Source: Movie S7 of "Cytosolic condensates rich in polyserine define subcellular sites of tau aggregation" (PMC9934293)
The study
The authors add tau seeds to cultured human cells and examine how proteins normally found in nuclear speckles, including SRRM2 and PNN, relate to the tau aggregates that form.

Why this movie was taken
It is one of three live-imaging examples of PNN in seeded cells. The cells are HEK293 tau biosensor cells, which express the tau K18 fragment (P301S mutation) tagged with CFP and YFP. They were seeded with brain extract from tau transgenic mice. Green is tau-YFP; aggregates appear as bright green signal. Magenta (called red in the caption) is PNN with a Halo tag, expressed from its own gene. Blue is a DNA stain, most likely Hoechst as in the paper's similar movies. Single panel. The printed clock, read as hours:minutes, runs from 00:00 to 23:40 in the usable frames, about 10 min per frame. The clock starts at the onset of imaging. Scale bar 10 µm.

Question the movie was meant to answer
Where and when do tau aggregates appear, and how does the PNN signal behave in the same cells before, during and after that?

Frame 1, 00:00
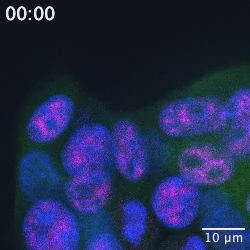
These HEK293 cells hold a tau pool that can be templated but, in this frame, has not visibly aggregated. They express tau K18, the microtubule-binding repeat region, with P301S, a mutation that favours assembly. Tau-YFP is weak and smooth through the cytoplasm, with no bright inclusion in any cell, as expected for soluble protein. The mouse-brain seeds are unlabelled, so the movie cannot show whether they have entered; aggregates too small to resolve could also be present.

PNN, an RNA-processing protein, is in its normal place, the nucleus. It concentrates in irregular patches against a dispersed nucleoplasmic pool, consistent with nuclear speckles, where splicing factors gather and exchange with the nucleoplasm. It is sparse in rounded areas that are probably nucleoli, most clearly in the nucleus with two large holes. One compact, bright DNA mass near the lower edge lacks PNN patches and has faint PNN signal around it, so that cell may be in mitosis, when speckles normally disperse. This matters because division alone can move PNN into the cytoplasm.

The experiment asks whether seeds convert soluble tau into aggregates, and whether PNN then leaves the speckles, joins the aggregates, or stays put. The PNN-rich nuclei here are the baseline for that comparison.

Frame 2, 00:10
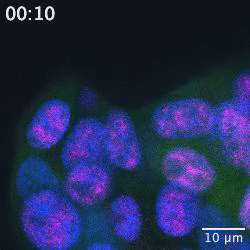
Tau has not visibly aggregated: tau-YFP is still smooth in the cytoplasm, and PNN remains in nuclear patches in the interphase cells. The nuclei shift by a few micrometres and the one with two probable nucleoli looks rounder, but cell movement or a slightly different optical slice could explain both.

The informative change is in the compact DNA mass near the lower edge. It is now broader and more oval, PNN fills much of it, and the faint PNN signal around it has declined. This strengthens the mitosis reading and suggests the cell was near its end: the nuclear envelope had probably re-formed and was importing PNN as the chromatin decondensed. In other cells, speckle proteins return to daughter nuclei within minutes of telophase and then rebuild speckles. No sister nucleus can be confidently identified, so a focus change remains possible. If the reading is right, PNN here leaves the cytoplasm after division without visible tau aggregates, a useful control for later mislocalization.

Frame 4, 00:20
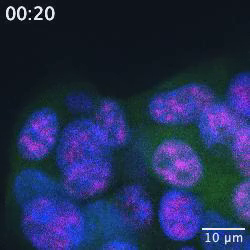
Tau remains visibly unconverted: tau-YFP is still smooth in the cytoplasm, with no lasting bright focus. PNN stays in the interphase nuclei. In the nucleus with two probable nucleoli, its patches persist around both, including a strong one between them, as expected for speckles that keep their overall position while their proteins exchange.

The suspected post-mitotic nucleus near the lower edge now has weaker, patchier DNA stain, and PNN is in small, uneven clusters rather than filling it diffusely. That fits chromatin decondensing while early speckles reassemble. However, its outline is also blurrier and it has shifted by a few micrometres, so it may be partly leaving the focal plane, and the division reading remains provisional.

Neighbouring nuclei shift in different directions and change overlap, so the cells are probably moving within the cluster, with some change in optical slice. A patch that fades in one nucleus is therefore not evidence of PNN loss.

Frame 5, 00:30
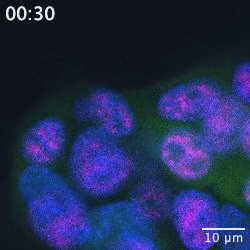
Tau is still not visibly converting: tau-YFP stays smooth in the cytoplasm, with no bright focus, and PNN remains nuclear. Half an hour of imaging therefore gives a pre-aggregation baseline, although seed uptake or small aggregates could go unseen.

In the nucleus with two probable nucleoli, PNN now forms thicker bands around larger, sharper PNN-poor areas. Nucleoli exclude most splicing factors, so a slice nearer their middle would produce this. Speckle rearrangement could contribute, but the strong PNN region between the nucleoli persists.

The suspected post-mitotic nucleus has lost most of its DNA and PNN signal together, leaving faint PNN around a dark centre. This joint fading suggests it is leaving the focal plane, so the weaker DNA signal I linked to decondensation at 00:20 may have been largely a focus effect. The dark centre could be a nucleolus, which would fit early G1 but does not prove a recent division. Neighbouring nuclei again move a few micrometres in different directions, as expected in a mobile, layered cluster.

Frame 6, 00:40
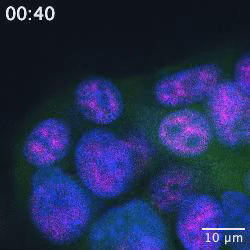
Tau stays soluble as far as the movie can show, with smooth cytoplasmic tau-YFP and no bright focus, and PNN remains nuclear. The main activity is rearrangement of the cluster. Several nuclei on its inner side, including the one with two probable nucleoli, shift about 3-5 µm toward the cluster's outer margin, while the outermost nucleus on the opposite side barely moves. This uneven displacement argues against stage drift alone and fits cells pushing past one another.

The PNN-poor areas in the two-nucleoli nucleus have shrunk again, while strong PNN persists between them. Their growth at 00:30 was therefore probably mostly a change of slice through stable nucleoli.

If I am following the right cell, the suspected post-mitotic nucleus has also shifted and now shows a broader outline, with PNN patches around its dark centre. That supports the focal-plane explanation for its fading and fits an interphase nucleus, but still does not establish a recent division.

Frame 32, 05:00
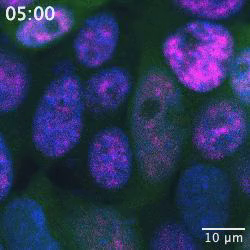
Tau still has not visibly converted after five hours: cytoplasmic tau-YFP is smooth, with no lasting inclusion, and interphase PNN remains nuclear. Cells now fill the once-empty margin. The nucleus with the broadest, most intense PNN domains entered the view at about 01:40 and has stayed traceable since; it turns from deeply notched to nearly rounded over the last 50 minutes, so the nuclei are pliable.

The interval's main event is a mitosis without tau. By 02:30 a cell has condensed its chromosomes and spread its PNN thinly through the cytoplasm. The DNA stays condensed for about 90 minutes, and at 03:50-04:00 a few PNN foci gather beside it, as mitotic interchromatin granules do. Two DNA masses at 04:10 then join one bent nucleus, which becomes oval with weak PNN. It covers about 160 µm² against 140 µm² before mitosis, and no separate sister is seen. The chromosomes probably re-entered one nucleus without full segregation, although a sister outside the plane is possible. No tau-YFP gathers on these PNN foci, nor on a bright extranuclear PNN spot at 01:50-02:10, so neither mitosis nor cytoplasmic PNN is enough for visible aggregation here.

PNN varies strongly between neighbours; two nuclei near the lower edge have DNA with little PNN. Without aggregates, expression, labelling or focus explains this better than tau-driven loss.

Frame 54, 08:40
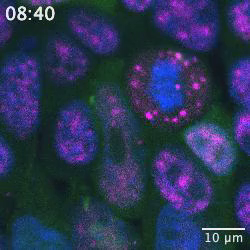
The cell with the most intense nuclear PNN has entered mitosis, and one of its cytoplasmic PNN foci now carries tau. Its nuclear envelope opened between 07:30 and 07:40, spreading PNN through the cytoplasm while neighbouring interphase cells kept theirs nuclear. The chromosomes have stayed condensed for an hour. PNN was mostly diffuse at first, with a few foci; by 08:40 about twenty surround the chromosomes. They resemble mitotic interchromatin granules, which in other cells gather speckle proteins mainly from metaphase onward. The broad DNA mass could be a tilted plate or early anaphase, but no separated sister sets are visible. One paler focus has clear tau-YFP; nearly all the others have none.

Tau may have come first at that site. A faint tau-YFP spot without obvious PNN sits at this nucleus's upper edge by 07:10-07:30, and a similar spot in the mitotic cytoplasm at 07:40 and 08:10 is only slightly enriched in PNN. It is lost in other frames, so whether it became the double-positive focus is unknown.

Tau is also starting elsewhere, without visible PNN. Short tau threads appear over a cell near the lower edge by about 06:20 and become brighter patches, and a focus persists from about 08:00 beside the elongated, weak-PNN nucleus. Tiny PNN dots outside that nucleus lack tau-YFP, so cytoplasmic PNN alone does not indicate recruitment by tau.

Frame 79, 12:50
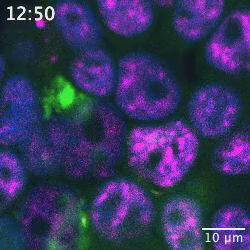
Tau and PNN are now growing together in a deposit that first appeared at a mitotic PNN focus. By 08:50 the paler focus seen at 08:40 is a bright double-positive patch about 1.7 µm long, while most other PNN foci lack tau. From 09:00 the DNA decondenses into one nucleus of about 200 µm², as large as before mitosis and with no sister in view, so division was probably incomplete. PNN returns to it, the tau-free foci dwindle by about 10:20, and nuclear patches rebuild. The tau-bearing deposit is not cleared with them: it reaches about 4.5 µm by 10:10 and nearly 6 µm by 11:40.

The deposit lies within the nuclear outline, but at 11:40 it protrudes past the edge, and nearby PNN-poor pockets contain tau-YFP. A nuclear fold or the nuclear surface is therefore likelier than the nucleoplasm. It dims by 12:50, probably by leaving the plane. In similar seeded cells, labelled tau seeds entered PNN-positive mitotic granules, where aggregates then grew (PMC12926022). That could explain this sequence, but these seeds are unlabelled.

Tau also aggregates without visible PNN. Foci around the elongated, weak-PNN nucleus multiply and gather into a bright, ragged core by about 12:30, and the deposit near the lower edge enlarges. Both nuclei had weak PNN before aggregates appeared, so their weakness need not reflect tau-driven loss.

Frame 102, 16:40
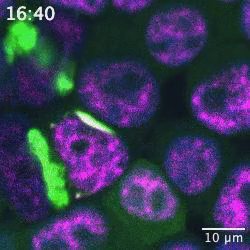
The PNN-containing tau deposit has come to lie as a shell on its nucleus. At 13:10 it reappears sharply at the nuclear border, about 6 µm long, and by 15:20 it is a lens of about 9 µm that still holds both labels at 16:40. It stays double-positive and moves with the nucleus for three and a half hours, so chance overlap is excluded. A thin double-positive thread hugs the opposite border until about 15:20, leaving small dots by 16:40. The deposit probably slid or turned out of the nuclear fold while adding tau and PNN; rotation alone could also lengthen its profile. The nucleus remains speckled, so only part of its PNN is outside. Newly made or exported PNN could join before import.

Recruitment is selective: the two larger inclusions have equally bright tau-YFP but almost no PNN, which also argues against bleed-through. Their nuclei have little PNN, so those cells may have too little tagged protein; a different aggregate structure could also explain it.

These tau-only inclusions do consume soluble tau. Cytoplasm around the weak-PNN nuclei, brighter than most before aggregation, is now the darkest in the view, while the inclusion-free neighbour keeps bright diffuse tau-YFP. The largest inclusion narrows into a rod about 22 µm long and loses most of its holes, through compaction or turning.

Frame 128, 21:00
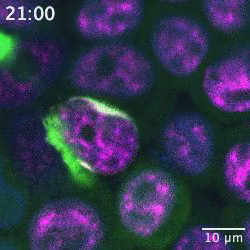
The PNN-containing tau behaves as a thin cytoplasmic shell around one nucleus. Its thick part spans about 12 µm, with faint edges carrying it to roughly 15 µm, up from about 9 µm at 16:40. Growth is not steady: the visible patch enlarges by 17:20, halves by 19:20-20:00 and recovers by 21:00, as expected when a curved sheet turns through one optical plane. At 18:20 the nucleus is squeezed to one side and the shell's curved edge stands off from it across dark cytoplasm, so this part is outside the nucleus and holds its own shape. At the opposite end, where small double-positive dots sat, a streak of 4-5 µm persists from 19:40; it may be another part of the shell. The nucleus is notched beneath the cap, perhaps pressed by it.

The large neighbouring inclusion has become ragged and now abuts this nucleus, yet most of it still lacks visible PNN. Proximity to a PNN-rich nucleus is therefore not enough; the inclusion probably belongs to the adjacent weak-PNN cell, though no cell boundary is visible.

Nuclear PNN persists but is weaker: its mean falls from about 1.3 times that of other nuclei at 16:20 to about 1.1 times from 17:20 onward. That fits partial loss to the aggregate, but this is one uncalibrated slice, and reduced synthesis or focus could contribute. The inclusion-free neighbour keeps diffuse tau-YFP and nuclear PNN.

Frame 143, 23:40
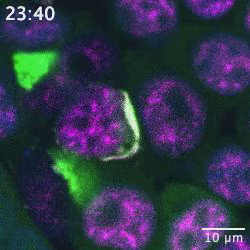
The PNN-positive tau now wraps a corner of its nucleus, probably as a curved sheet rather than separate deposits. For most of the interval it is a single band of about 12-14 µm along one border; by 23:20-23:40 a thin arm carrying both labels appears along the adjoining border, giving a hook about 20 µm long. The band turns with the nucleus as the sharp nucleolar hole fades, so rotation may have brought existing aggregate into the plane, although tau and PNN could also be adding at its edge. The double-positive streak seen at 21:00 is gone by 21:50 and may have been another slice of this sheet.

The nucleus pulls away from the ragged neighbouring inclusion, which stays beside the weak-PNN nucleus, supporting separate cells. That inclusion remains mostly PNN-free, except for small pale spots at its edge, and the compact inclusion still lacks visible PNN. Recruitment therefore remains selective, and PNN-rich nuclear patches persist even where cytoplasmic PNN has accumulated.

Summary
Soluble tau K18 (P301S) can be templated by seeds, while PNN normally concentrates in nuclear speckles. Through 05:00 tau-YFP stayed smooth and interphase PNN stayed nuclear. A first mitotic cell released its PNN at 02:30 and formed PNN foci at 03:50-04:00 without visible tau.

The first tau threads and foci appeared in the cytoplasm between about 06:00 and 08:00. The PNN-richest cell entered mitosis at 07:40. Its PNN dispersed, then gathered into about twenty foci; one carried tau at 08:40 and was a clear double-positive deposit by 08:50. The cell re-formed one nucleus as large as before, with no sister in view. The tau-free foci dwindled as PNN re-entered it, but the deposit persisted and grew, probably in a nuclear fold. It lay at the nuclear border from 13:10, became a lens of about 9 µm by 15:20, and formed a shell, seen as a hook of about 20 µm at 23:40, although rotation explains part of the change. Meanwhile two neighbouring weak-PNN cells built larger inclusions almost free of PNN, and their diffuse tau-YFP fell.

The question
The movie answers it for one well-followed cell. Times count from imaging onset, not seeding. Before aggregation, its PNN is nuclear; in mitosis it becomes cytoplasmic; at 08:40-08:50 tau brightens at one PNN focus; afterward PNN stays with that tau for nearly 15 hours while most PNN returns to nuclear patches. Mitosis and PNN foci alone do not make visible aggregates, because the earlier mitotic cell made none and most foci here stayed tau-free. PNN is not visibly needed either, since the two other cells aggregate tau without it.

Which protein came first is less certain. A faint tau spot lacking obvious PNN was already beside this nucleus at 07:10-07:30, and its link to the later deposit is unproven. In similar cells, labelled tau seeds entered PNN-positive mitotic granules before aggregates grew there (PMC12926022), but these seeds are unlabelled. Mean nuclear PNN in this cell falls relative to other nuclei, from at least 1.3 times in most earlier frames to about 1.1 times after 17:20. That fits partial relocation, but one uncalibrated slice cannot prove it.

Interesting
First, a tau-bearing mitotic focus survives when its tau-free neighbours dissolve. Tau may lock PNN into a structure that the end of mitosis cannot take apart. The sequence is clear in one cell only. Photobleach PNN in tau-positive and tau-negative foci of the same mitotic cell, and image labelled seeds to learn which arrives first.

Second, the PNN-positive deposit follows the nuclear border as a shell, and at 18:20 its edge stands off when the nucleus shifts, so that part is outside. Perhaps the re-forming nucleus closed around it. In related cells, perinuclear tau rings also form without mitosis (PMC12934672), so this is a guess. Volume imaging with lamin would test it, and pulse-chase Halo labelling would separate old from new PNN.

Third, bulky inclusions in weak-PNN cells use up soluble tau yet hold almost no PNN. PNN supply or the aggregate's site of origin could decide recruitment. Those nuclei were weak before aggregation, which favours supply, but few cells are seen. Vary PNN levels in one clone and compare aggregates of mitotic and interphase origin.

